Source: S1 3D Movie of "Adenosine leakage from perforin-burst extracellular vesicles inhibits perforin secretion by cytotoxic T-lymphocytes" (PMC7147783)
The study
The authors isolate EVs from the culture medium of a human breast cancer cell line, MDA-MB-231-luc-D3H2LN, grown with or without IFN-γ. They use high-speed atomic force microscopy (AFM) and other assays to ask how the pore-forming protein perforin affects EVs, and what EV contents do to cytotoxic T-lymphocytes.

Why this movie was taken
It is the negative control for the perforin movies. EVs from vehicle-treated (no IFN-γ) cells lie on mica in PBS at room temperature, and CaCl2 is added, given as after 2.6 s in the matching flat movie (S1 Movie). No perforin is mentioned for this movie. There is no fluorescent marker. It is a single-panel 3D surface plot made in ImageJ from 8-bit grayscale AFM images; height and grey level both show topography. Z-axis 255 = 70 nm; X and Y, 200 pixels = 1000 nm each. The flat movie was taken at 1 frame per second and played at 10 frames per second. No clock is printed.

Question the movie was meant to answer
Do the number, shape or height of the EVs change over time when CaCl2 is added, and if so, how?

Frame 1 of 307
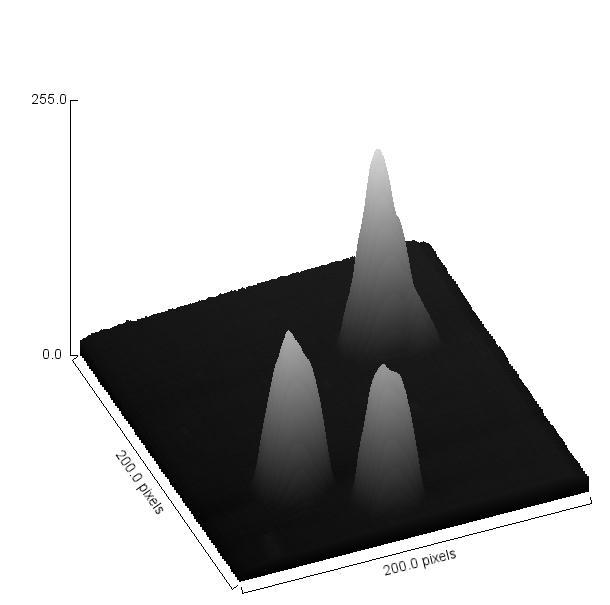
Three vesicles shed by breast cancer cells sit intact and well separated on mica, before or just at the start of the calcium test. Each EV is a closed lipid bilayer around cytosol-derived cargo, carrying membrane proteins from its parent cell. EVs form either inside multivesicular endosomes or by budding from the plasma membrane, and height alone cannot tell which route these took. With no label, topography is the only readout, so the movie reports membrane shape but not cargo or permeability.

The EVs rise roughly 37–55 nm by the plot's scale but spread about 150–250 nm at the base. They are low domes, as expected of EVs flattened by adhesion to a charged surface (PMC13045765), and are broadened by the AFM tip; the steep spikes come from the stretched height axis. The tallest EV has a shoulder, and its foot slopes into a separate small body about 17–18 nm high that touches it. That body could be a much smaller vesicle, a membrane bud or attached protein. One smaller EV has an uneven top, which could be a soft membrane, attached material or scanning effects.

Perforin needs calcium for stable membrane binding (PMC10400287), so calcium must be tested alone. Ca²⁺ could itself bridge anionic lipids, tighten adhesion to mica or promote aggregation. If it does not damage these EVs, all three should persist at similar heights. The flat mica around them gives a clean baseline.

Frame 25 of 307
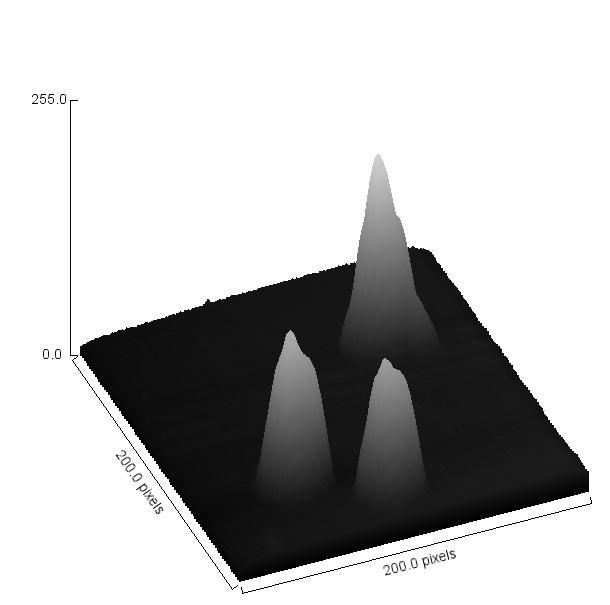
All three EVs stay closed, attached and separate, holding their heights through what is probably still the pre-calcium baseline. If the stated 2.6 s is playback time, CaCl₂ arrives just after this frame; if it is real time, it arrived within the first few frames. So this stability cannot yet be credited to calcium tolerance, but it does show that roughly 24 s of repeated scanning leaves the EVs in place.

The tallest EV appears about 1–2 nm lower and the smallest about 2 nm higher, but the mica beneath tilts the same way, so neither has clearly deflated or swollen. The EV beside the smallest one develops a sharper notch below its summit within the first several frames and keeps it, without losing height. Its soft membrane or attached surface proteins may have shifted locally under the tip, though changed tip contact could give the same profile. A leaking, collapsing vesicle would be expected to lose height, and none does.

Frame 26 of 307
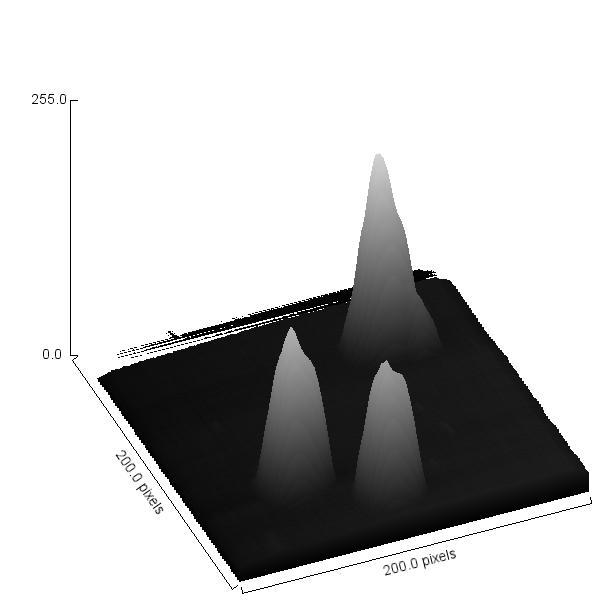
The three EVs remain closed, attached and separate as a disturbance begins at what is probably the moment of CaCl₂ addition. Along the far edge of the scanned mica, a strip of roughly a tenth of the field drops out into broken lines. At one frame per second, that is about 0.1 s of lost tracking. This is most likely liquid injection jolting the cantilever, not a change in the mica or membranes. It falls at frame 26, or 2.6 s at 10 frames per second, so it favours the playback-time reading: the first 25 frames were probably pre-calcium baseline.

The EVs' summits move by only about 1 nm or less, and the tallest EV's shoulder looks slightly smoother; both are within scan-to-scan variation. The far edge is probably the last part of each image to be scanned, so the EVs were traced just before the jolt. Their shape here is a final baseline, and says nothing yet about whether they withstand the disturbance or the calcium.

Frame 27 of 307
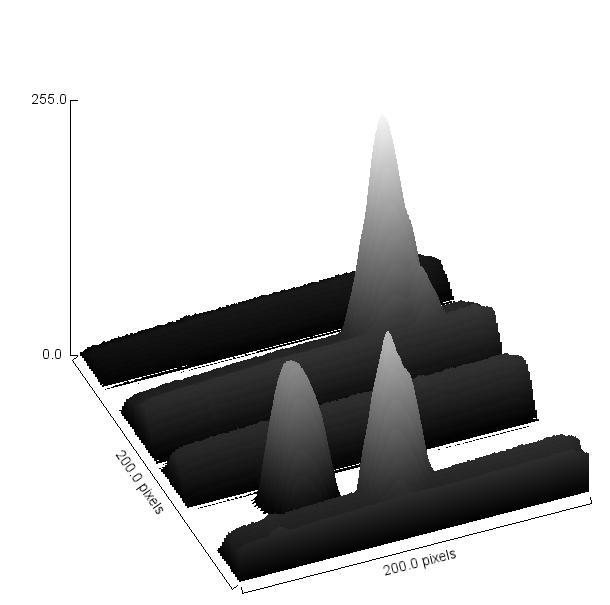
All three EVs remain attached and separate while the liquid around them is still strongly disturbed, probably by the CaCl₂ injection. The mica appears as about four ridges and troughs running along the scan lines. Solid mica cannot ripple this way, so a vertical swing of the cantilever or stage, several times per second, must be displacing each line.

That swing probably explains most of the apparent EV changes. The tallest EV reads about 10 nm higher and the smallest about 8 nm higher, while its neighbour reads about 9 nm lower where the surrounding mica drops out of range. Calcium-driven swelling or collapse would not also shift the bare mica. The neighbour's notch has smoothed, but unstable tip contact could do this without membrane remodelling.

This is the first scan in which the EVs themselves are traced during the disturbance, and none has been swept off the mica. Calcium's effect must wait for a flat baseline.

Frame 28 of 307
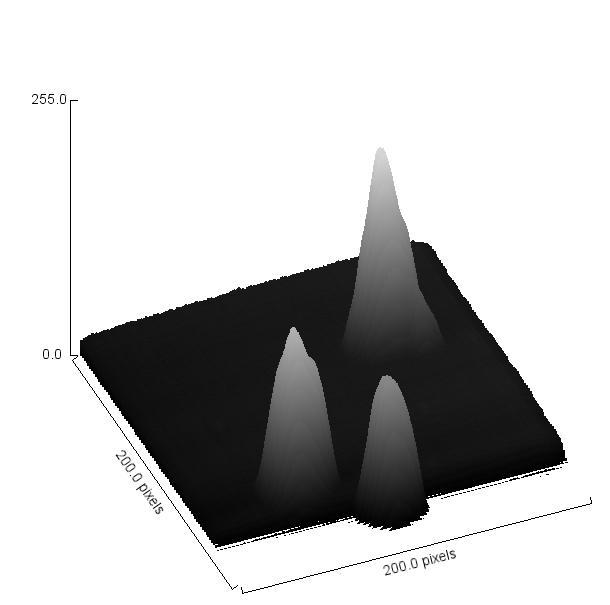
All three EVs have stayed on the mica, closed and separate, through the worst of the disturbance, so their adhesion withstands what was probably the CaCl₂ injection. The mica reads flat again over most of the field. With it, the tallest EV drops about 9 nm and the smallest EV's neighbour rises about 9 nm, nearly undoing their frame 27 shifts. A membrane that had swollen or leaked would be unlikely to reverse so exactly within a second. The neighbour's notch also returns, so its smoothing was probably lost tracking rather than remodelling.

The smallest EV now reads about 12 nm lower and looks smoothly domed, but it sits at the edge of a strip where the mica still falls out of range. Its neighbour looked lowered and rounded in the same situation one frame ago. This is therefore probably residual vertical drift rather than calcium-induced deflation; its height should recover once that strip does.

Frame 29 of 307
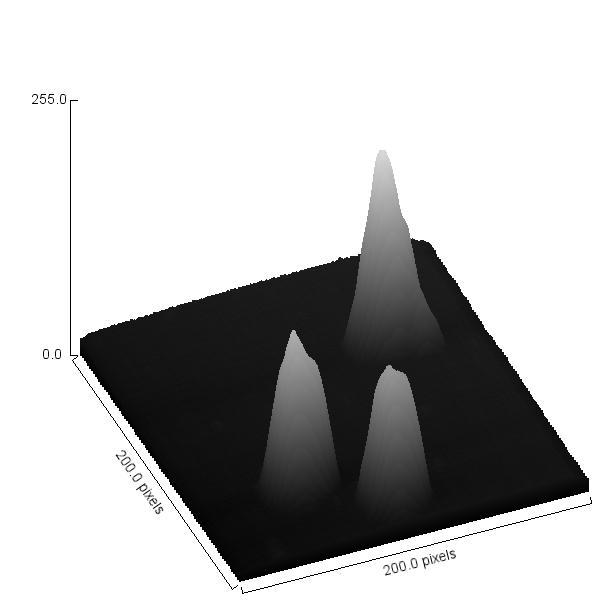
All three EVs now sit closed, attached and separate on fully recovered mica, so the disturbance from what was probably the CaCl₂ injection has left no lasting change in their number or gross shape. The smallest EV regains about 2–3 nm as the missing strip of mica returns beneath it, which supports vertical drift rather than deflation. Added to its earlier swings, this puts it within about 1–2 nm of its height before the ripples.

Its smooth dome also gives way to an uneven, two-level summit, so the smoothing was probably lost tracking of surface relief rather than membrane rounding. That relief could be soft membrane or attached proteins. The other two EVs shift by less than 1 nm and keep their shoulder and notch.

A rapid, gross calcium effect such as rupture or fusion is therefore not seen. If Ca²⁺ is still mixing, slower flattening or adhesion changes remain possible, and this flat frame gives a baseline for detecting them.

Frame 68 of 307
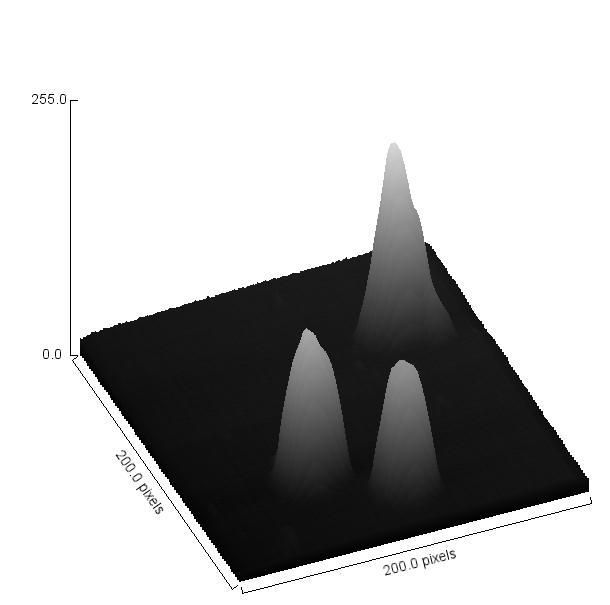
About 40 s after what was probably the CaCl₂ addition, all three EVs are still closed, separate and attached, so a slower calcium-driven rupture, fusion or detachment has not appeared either. They creep together by a few tens of nanometres, then shift about 40–50 nm along the other axis at frames 57–58. The tallest EV, traced last, shifts one scan before the other two, so the scanned area probably moved partway through an image. Their spacing is preserved, so the EVs are not sliding or being drawn together by Ca²⁺ bridging.

From about frame 45 all three EVs look taller and broader, with flanks stretched to the same side. At frame 49 they read about 5 nm higher with footprints roughly half as large again, but they are nearly normal by frame 55. Matched, one-sided stretching of separate vesicles is probably imperfect tip tracking, since calcium-driven swelling would be unlikely to reverse so quickly.

The EVs end within about 1–2 nm of their frame 29 heights, too little to show deflation. The smallest EV's summit is rounder and its neighbour's notch shallower. Membrane relaxation or altered tip contact could explain both.

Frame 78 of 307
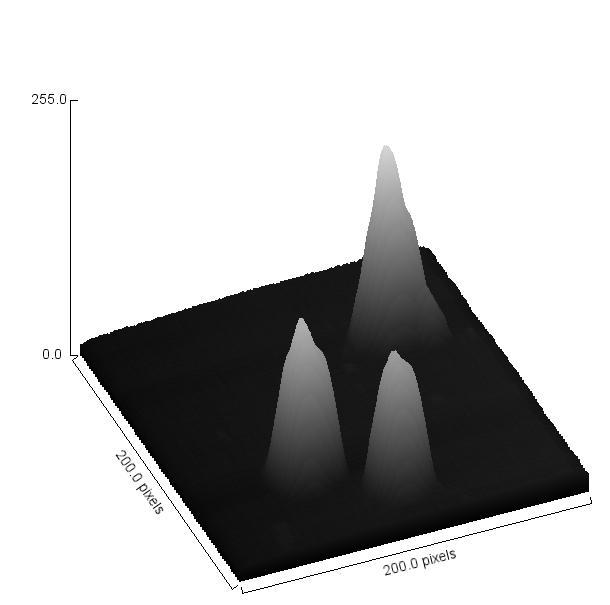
About 50 s after what was probably the CaCl₂ addition, all three EVs remain closed, attached and separate, still with no sign of rupture, fusion or deflation. The two shorter EVs read about 2–3 nm higher and the tallest about 1 nm lower. The mica has tilted in the same sense, and one summit flickers by about 2 nm between nearby frames, so this is not evidence of swelling. The EVs also shift together by roughly 20–30 nm, mostly in the last few frames, consistent with stage drift.

The fine relief has come back: the smallest EV's neighbour regains its notch by frame 70 and largely keeps it, and the smallest EV's summit turns from round to two-level after frame 75. Its return argues against lasting membrane relaxation as the cause of the smoothing at frame 68. Soft membrane or attached proteins could be intermittently resolved, but shoulders on the same side of all three EVs could also reflect an asymmetric tip, so I would not assign them to membrane structure.

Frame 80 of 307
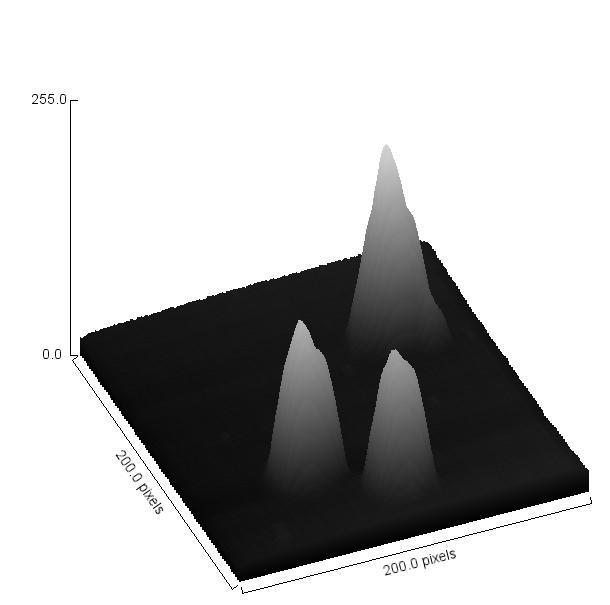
All three EVs stay closed, attached and separate, about 54 s after what was probably the CaCl₂ addition, with no lasting change in height. For a single scan at frame 79, the tallest EV reads about 3 nm lower and the two shorter ones about 2–3 nm higher, and all return to within about 1 nm by frame 80. The bare mica tilts the same way, its far corner falling out of range while the side nearer the two shorter EVs rises. This is therefore a brief vertical shift of the cantilever or stage, not one EV deflating while two swell.

The neighbour's notch and the tallest EV's shoulder both look crisper after this scan. Calcium could in principle reorganise membrane or surface proteins, but features sharpening on the same side of separate EVs fit a change in tip contact better, which strengthens the asymmetric-tip explanation for these shoulders. The EVs' bilayers still show no sign of gross calcium damage.

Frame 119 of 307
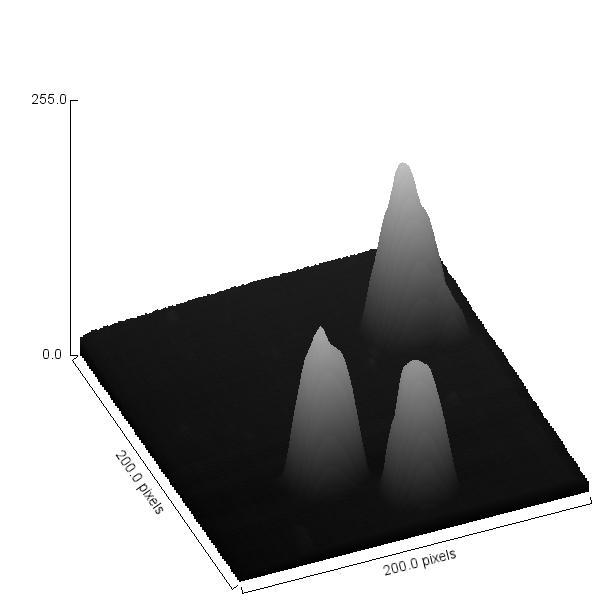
About 90 s after what was probably the CaCl₂ addition, all three EVs remain closed, attached and separate, but the tallest may be slowly settling. From about frame 87 its summit sinks steadily beneath the flicker, ending about 5 nm lower (roughly a tenth of its height) with a blunter top. The small body at its foot keeps its height of about 18 nm, so a change in height scale or a general loss of feedback is unlikely. The two shorter EVs fall by about 1–3 nm at most, and all three drift together by about 50 nm.

A soft vesicle could flatten like this as it spreads on mica, helped by Ca²⁺ bridging or repeated tapping, or after losing a little internal volume. All three footprints read about 5–8% larger by about frame 90, whether or not the EV is sinking. That shared widening is more likely tip contact than membrane spreading. This is not collapse.

The smallest EV's summit rounds from about frame 99 onward, while its neighbour's notch stays sharp. The same tip scans both, so an asymmetric tip alone no longer explains this relief; local membrane or surface-protein rearrangement becomes more plausible.

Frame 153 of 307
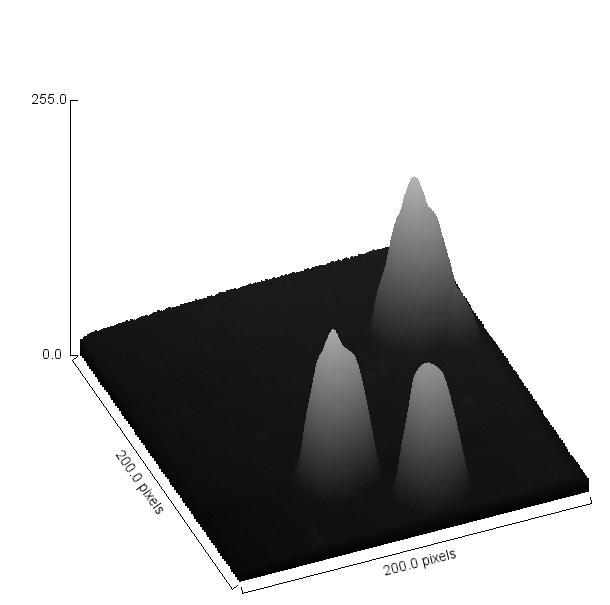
The tallest EV keeps settling, while all three remain closed, attached and separate about 2 min after what was probably the CaCl₂ addition. Its summit loses a further 3–4 nm gradually, with about 1 nm of flicker. The shorter EVs fall by 1–2 nm at most, and their shared shift fits mica drift.

The tallest EV's shoulder hardly drops, so its summit now stands less far above it. That argues against a simple vertical offset and favours local flattening of the upper membrane. Its base does not visibly widen, which weakens my earlier idea of spreading on mica. Repeated tapping on a soft cap, slight volume loss or rearranged surface material are possible, as is poorer tracking near the scan edge; without a calcium-free run, Ca²⁺ cannot be singled out.

The smallest EV's neighbour reads about 3–4 nm taller around frame 130 but is back by frame 136, so this is not lasting swelling. Its notch and the smallest EV's round summit persist.

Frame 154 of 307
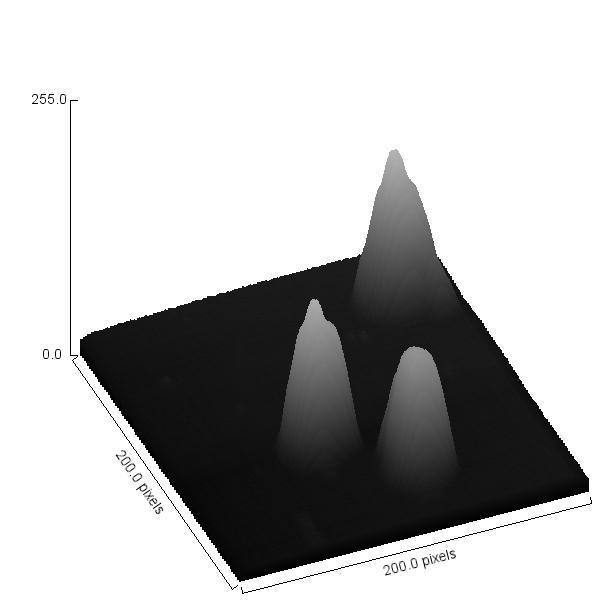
All three EVs remain closed, attached and separate as the scanned area jumps beneath them, about 2 min after what was probably the CaCl₂ addition. Within one frame the tallest EV and the notched neighbour shift about 120 nm in the same direction, and faint bumps on the bare mica move with them. The vesicles have therefore not been pushed along or drawn together by Ca²⁺ bridging. The operator probably repositioned the scan.

The tallest EV keeps its height within about 1 nm, so its earlier settling neither reverses nor visibly accelerates, even with the EV closer to the far scan edge. The neighbour reads 1–2 nm higher, which is within its usual flicker.

The smallest EV looks broader and flatter-topped, and its centre shifts only about 90 nm, but its height is unchanged. Its outline is elongated along the direction of the jump and broken into bands. It lies among the first lines of the scan, so it was probably traced more than once while the stage was still moving. That stretches the image rather than flattening the membrane.

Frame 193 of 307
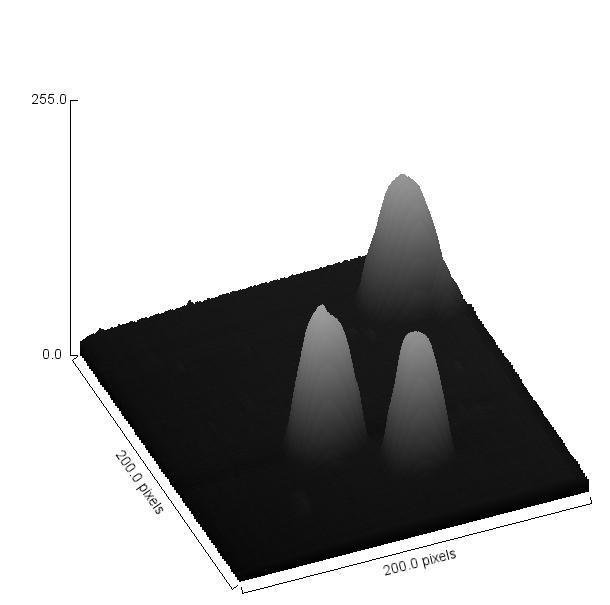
The tallest EV loses most of its protruding cap, though all three EVs remain closed, attached and separate nearly 3 min after what was probably the CaCl₂ addition. Its summit sinks by about 4–5 nm up to frame 180, then by about 3–4 nm more by frame 187, leaving a rounded dome about 8 nm lower, at roughly 35 nm. It is no longer the tallest: the notched neighbour now stands at about 39–40 nm. The shoulder and the small body at its foot barely drop and the base does not widen, so this looks like local loss of the cap rather than deflation or spreading of the whole vesicle.

The notched neighbour loses perhaps 3–4 nm after frame 167, and its notch becomes shallower. All three footprints read slightly narrower than before the scan was repositioned, which argues against a blunter tip. Compression of soft membrane or displacement of surface material by tapping is more likely. Slight volume loss, a slow Ca²⁺ effect and poorer tracking remain possible.

The smallest EV is compact again on the scan after frame 154 and its height then holds, so its flattening at frame 154 was a scan distortion, not membrane softening.

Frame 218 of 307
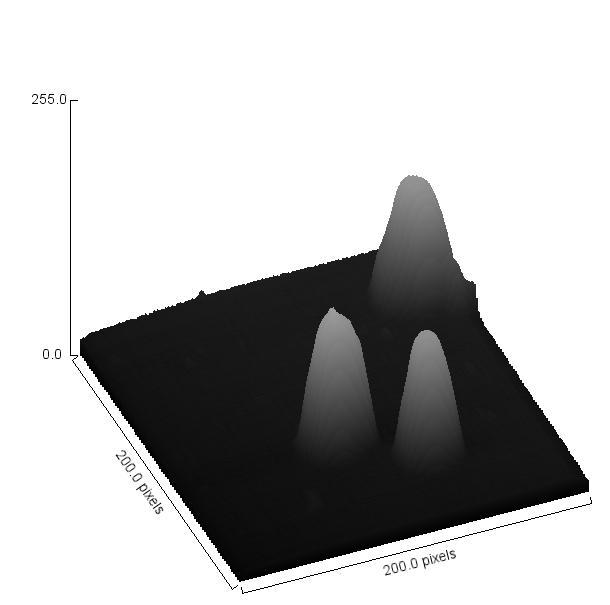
The originally tallest EV has nearly stopped settling, and all three remain closed, attached and separate just over 3 min after what was probably the CaCl₂ addition. Its last small peak gives way to a broad, smooth dome by about frame 210, yet its summit drops only about 1 nm, to about 34 nm. This slowing fits a limited amount of soft membrane or surface material being pressed down or displaced better than steady leakage, though a slight volume loss that has reached equilibrium could look the same.

The notched neighbour's peak sharpens and blunts repeatedly, varying by 2–3 nm and ending about 1–2 nm lower. Some of the loss I reported at frame 193 may therefore be flicker in a mobile or poorly tracked tip of surface material. The smallest EV does not change.

A ledge appears to build at the foot of the originally tallest EV as shared drift carries the EVs about 30 nm toward the scan boundary. This is the small body already attached there, now cut by the boundary, which exposes its height as a step. It is not newly spread membrane or freshly bound material.

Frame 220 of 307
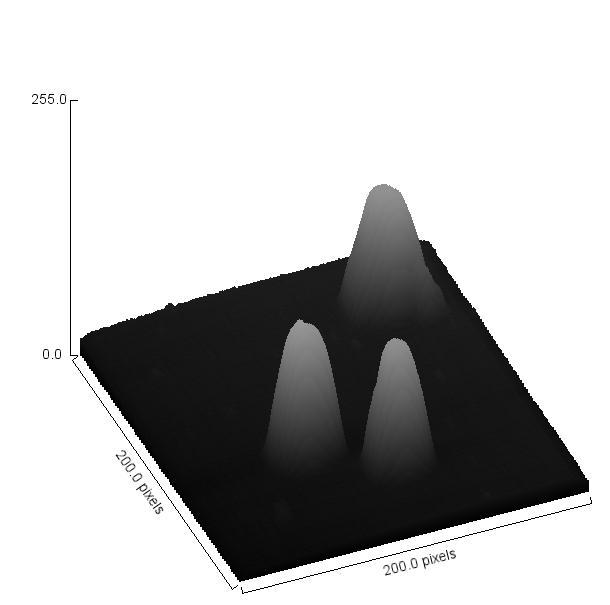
All three EVs stay closed, attached and separate through a second jump of the scanned area, a little over 3 min after what was probably the CaCl₂ addition. At frame 219 only the originally tallest EV shifts, with a skewed profile and the mica around it briefly reading about 3 nm lower. By frame 220 all three have moved about 90 nm the same way and the mica is flat again. The operator probably re-centred the scan partway through that image, so Ca²⁺ did not pull the vesicles along.

With this EV now clear of the boundary, the small body at its foot is fully in view again, still about 17 nm high and in the same place against the EV. It has neither fused with its larger partner nor detached.

The EV's blunt cap does not recover away from the edge, making edge tracking a less likely cause of its lost height. The neighbour's peak sharpens for one scan, then blunts; this is flicker, not swelling. The smallest EV keeps its height.

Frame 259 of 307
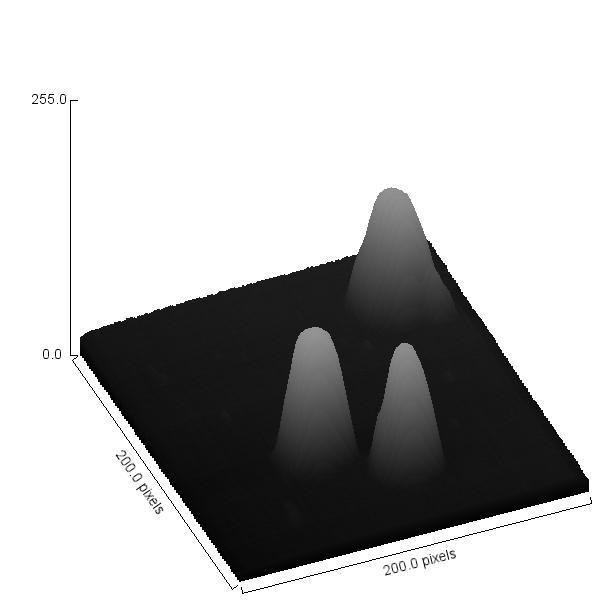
The notched neighbour loses its small peak and settles into a smooth dome, while all three EVs remain closed, attached and separate almost 4 min after what was probably the CaCl₂ addition. The peak still flickers up to frame 239. By frame 246 it is gone, with about 1–2 nm of height, and it is absent at frames 253 and 259. The originally tallest EV lost its cap earlier in a similar way, so tapping has probably pressed down or displaced soft membrane or surface material here too. The peak has returned before, so the loss may not be final.

The other two EVs keep their heights within about 1 nm on level mica. The three now lie within about 2–3 nm of one another, at 34–36 nm, although they began spread over about 17 nm; the former tallest is now slightly the lowest. Both of the other EVs gain a slight bend on the same flank, which suggests altered tip contact more than membrane remodelling. A slow Ca²⁺ effect cannot be excluded. Their shared shift of roughly 25–30 nm fits drift.

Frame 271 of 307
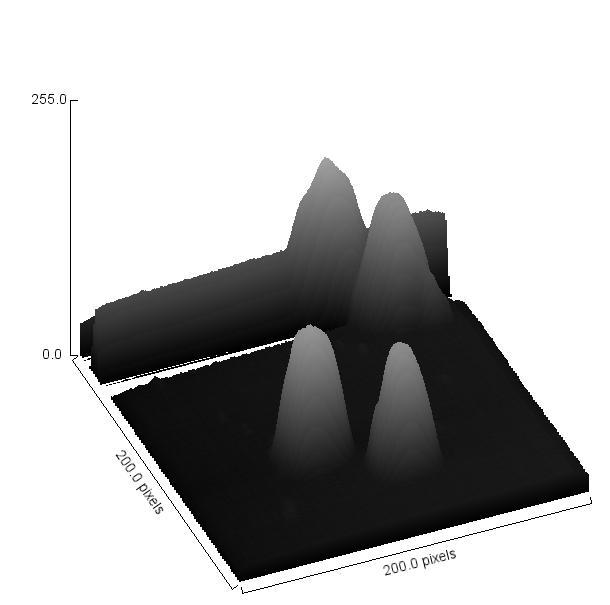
All three EVs remain closed, attached and separate about 4 min after what was probably the CaCl₂ addition, but an abrupt disturbance now interrupts the end of the scan. Until frame 269 the EVs hold their heights within about 1–2 nm, with only a brief dip in the far mica at frame 267. The neighbour stays smooth-domed, apart from slight unevenness at its summit now, so its peak has not clearly returned.

A fourth peak then appears beyond the originally tallest EV, on a strip of mica that itself drops out of range and rises by roughly 20 nm. Rigid mica cannot do this, so the cantilever or stage has jerked, much as around frames 26–27. The peak is continuous with that EV's own trace, sheared sideways by about 100 nm, so it is almost certainly the same vesicle traced again as the stage slipped. Budding or calcium-driven fragmentation is unlikely: the EV below keeps its height within about 1 nm, and could not supply so large a vesicle.

